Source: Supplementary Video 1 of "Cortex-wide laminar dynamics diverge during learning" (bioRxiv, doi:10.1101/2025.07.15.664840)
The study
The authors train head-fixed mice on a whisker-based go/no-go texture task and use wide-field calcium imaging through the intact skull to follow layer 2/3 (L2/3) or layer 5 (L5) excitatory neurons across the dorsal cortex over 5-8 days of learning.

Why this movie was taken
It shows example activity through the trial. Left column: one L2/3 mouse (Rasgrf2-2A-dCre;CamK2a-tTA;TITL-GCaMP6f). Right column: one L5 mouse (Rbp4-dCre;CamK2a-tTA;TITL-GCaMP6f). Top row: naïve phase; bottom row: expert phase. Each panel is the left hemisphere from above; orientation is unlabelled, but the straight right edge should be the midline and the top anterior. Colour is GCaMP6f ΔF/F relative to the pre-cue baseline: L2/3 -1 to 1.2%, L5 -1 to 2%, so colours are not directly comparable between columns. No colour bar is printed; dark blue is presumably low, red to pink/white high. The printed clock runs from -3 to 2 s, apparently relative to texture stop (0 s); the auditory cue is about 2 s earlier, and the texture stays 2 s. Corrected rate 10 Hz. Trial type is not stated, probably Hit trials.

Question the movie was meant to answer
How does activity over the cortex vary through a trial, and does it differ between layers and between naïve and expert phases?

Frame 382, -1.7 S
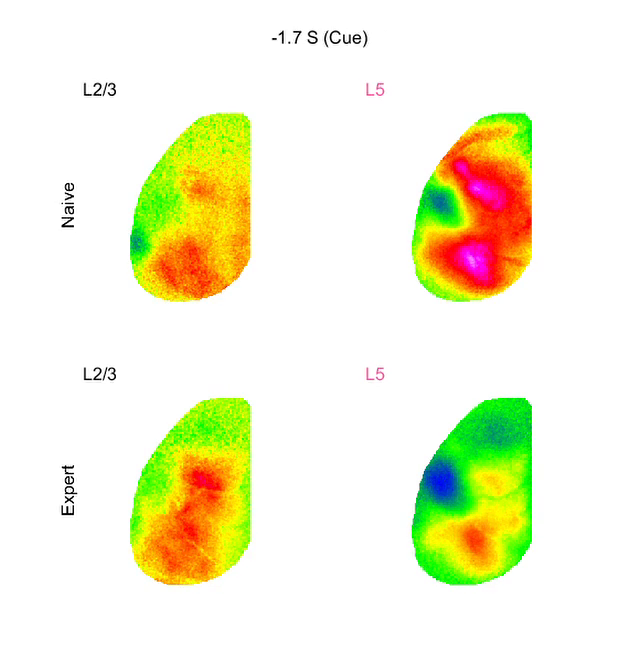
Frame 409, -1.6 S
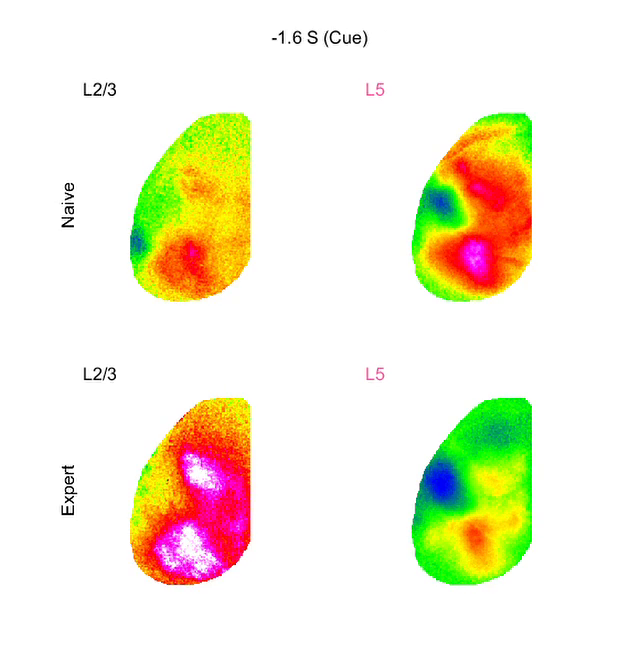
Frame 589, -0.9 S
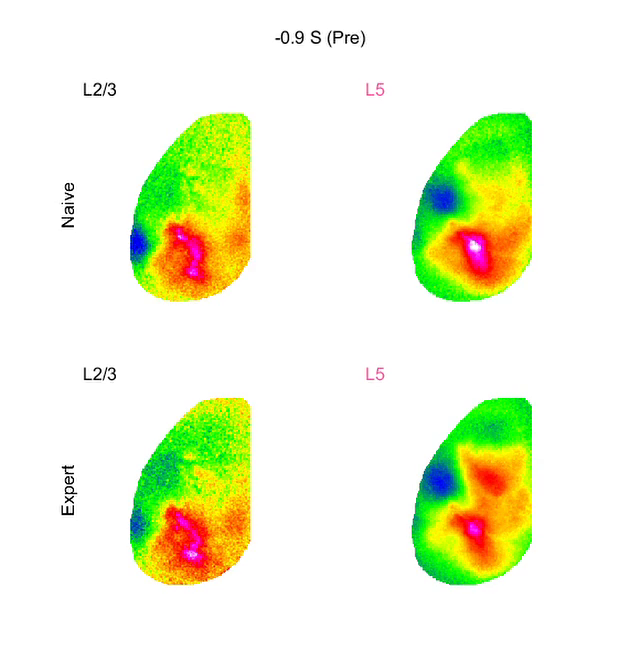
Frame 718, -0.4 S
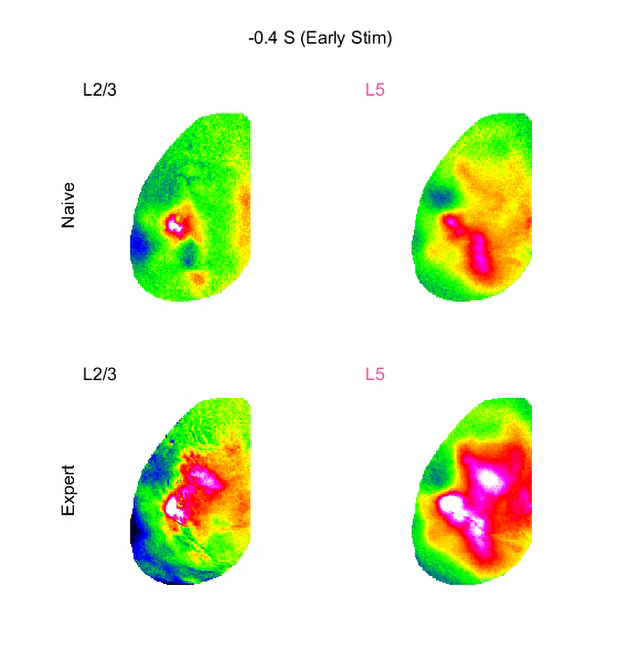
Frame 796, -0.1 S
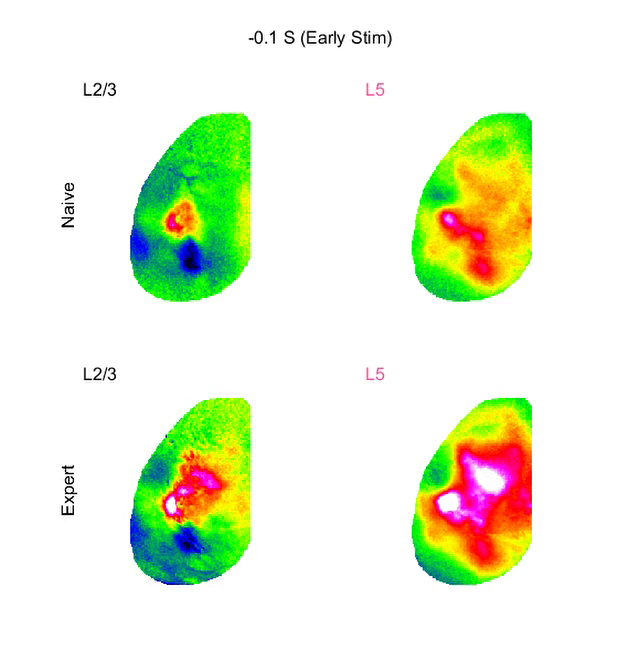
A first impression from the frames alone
Part of the naïve L5 cue pattern reappears in the expert about 2-3 s later, after touch. Seen: at -1.9 to -1.6 s naïve L5 has an oblique active stripe along the anterolateral rim plus a strong central focus. The expert lacks the stripe at that time but shows a similar stripe and central focus from about 0.3 to 1.4 s. Inference: one motor-related network, perhaps for licking or body movement, may be recruited by the cue before learning and moved to the decision period afterwards. This would be a change in timing rather than a simple loss of L5 activity. The posterior part does not return equally, so the match is partial.

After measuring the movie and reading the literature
Front-of-cortex activity occurs later after mice learn
In the one mouse shown, activity of deep cortical output cells at the front of the brain is lost right after the starting sound once the task is learned and is stronger during touch, where it already occurred before learning; the paper shows both changes, and altered movement timing is a likely but untested cause.

The test that matters most, aligning the maps to the mouse's own limb and lick movements, cannot be run: the movie holds trial averages of one L5 mouse and no behaviour. The cause stays inferred.

Before this mouse has learned the task, the starting sound is followed by wide L5 activity, including limb cortex and an oblique band along the front-lateral rim. After learning the frontal part is absent at the cue and strong during touch. The decoded rim signal is 1.37 units at -1.8 s in the naive phase, flat in the expert then, and 1.92 at 1.2 s in the expert. Among frontal pixels the naive cue map matches the expert late map (r 0.87) better than the expert cue map (0.61), beyond random maps of equal smoothness.

The stronger claim, that one pattern moves by 2-3 s, fails. Over the whole hemisphere the naive cue map matches the expert best at the same trial time (0.82-0.87), and the late match is not beyond chance (0.40, p=0.055). Limb cortex returns around -0.4 s, the rim peaks at 1.2 s, and visual cortex does not return. Above all, the naive mouse already has the late frontal pattern. The expert late map resembles that naive late map more than the naive cue map in 6 of 6 versions of the test. So activity is lost at the cue and enlarged at a time when it already occurred. The rim's sudden onset at 0.3 s is partly a colour-scale effect.

Movement is the likely cause, about 0.6. Expert L5 mice move much more from texture stop on, and L5 activity follows body movement. Against it, only 1 of 7 L5 mice shows a large naive cue movement peak that drops, the mouse in the video is not identified, and the rim peaks later than group movement. A lick-only network is less likely, since correct rejections give nearly the same late map.

The paper reports both halves, prints these maps, and in Supp Fig 5a plots a negative link between cue activity in S2 and late motor activity over learning. It does not, in what I read, compare the cue and late maps. PMC7142160 already found less movement at cue and more at touch in this task; PMC8285666 ties delay activity to anticipatory movement. What is left as new is a frontal resemblance in one mouse that has a simpler reading. Interest is low.

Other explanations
1. One intact motif moved from cue to decision. For: frontal r 0.85-0.87 beyond surrogates. Against: all of (a)-(d) above; partial correlation favours the naive late map. 0.1.
2. Lick-specific network. For: lateral frontal position; in the sister L2/3 study licking fell in cue/pre and tended to rise in stim. Against: the expert L5 late map, rim included, looks nearly the same in correct rejections (Supp Fig 6a, 1 example mouse); motor AUC in the late period is below 0.5, i.e. not larger in Hit than CR (Fig. 7b). Early licks in CR are not excluded. 0.1 as sole cause.
3. Loss of a cue/arousal response plus independent growth of late frontal L5 activity, without a movement cause. Fits checks as well as movement does. 0.25.
4. Fixed optical or vascular structure shapes the rim. For: constant position by the mask edge. Against as full cause: amplitude changes with time and phase; 405 nm correction used. 0.2 for shape, <0.05 for timing.
5. Display scaling: partly true for the onset at 0.3 s; not for the cue difference.
6. Splice or registration error: no evidence.

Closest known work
Nearest opened: PMC7142160 (Gilad & Helmchen 2020; passages), same task in L2/3. Movement probability fell in cue and rose in stim with learning; licking fell in cue/pre and rose, not significantly, in stim; movement was treated as a confound of widespread activity. Different: L2/3, no comparison of maps across trial time.
PMC8285666 (Esmaeili 2021; opened, passages): novice vs expert wide-field imaging in a delayed whisker task; experts move less early and more in the delay; widespread delay activity largely follows anticipatory movement, with a focal frontal remainder. Different: other task, not L5-specific.
Left as new: only the frontal map resemblance in one L5 mouse, which is better explained by the naive late map.
Not opened, search only: PMC6859494, PMC8856656, PMC13541488, PMC7647397.

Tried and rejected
Whole-map correlation as proof of reappearance: peaks at matched time, late r not beyond surrogates (p=0.055); only its high-passed version is (0.45, p=0.001), and there expert cue is still higher (0.76). Posterior correlation: 0.92-0.93 at expert cue, about 0.2 at 1.0 s. L2/3 comparison: null late after high-pass, but 0.61 (p=0.043) unfiltered in y<70. Frontal similarity as specific to expert late: rejected, naive late is as high or higher (y<70 0.88, y<45 0.88). Rim-minus-inner contrast as stripe index: rejected, the expert medial gradient drives it negative at -0.6 to 0.2 s. Three searches found no cue-to-late map comparison; this is limited.

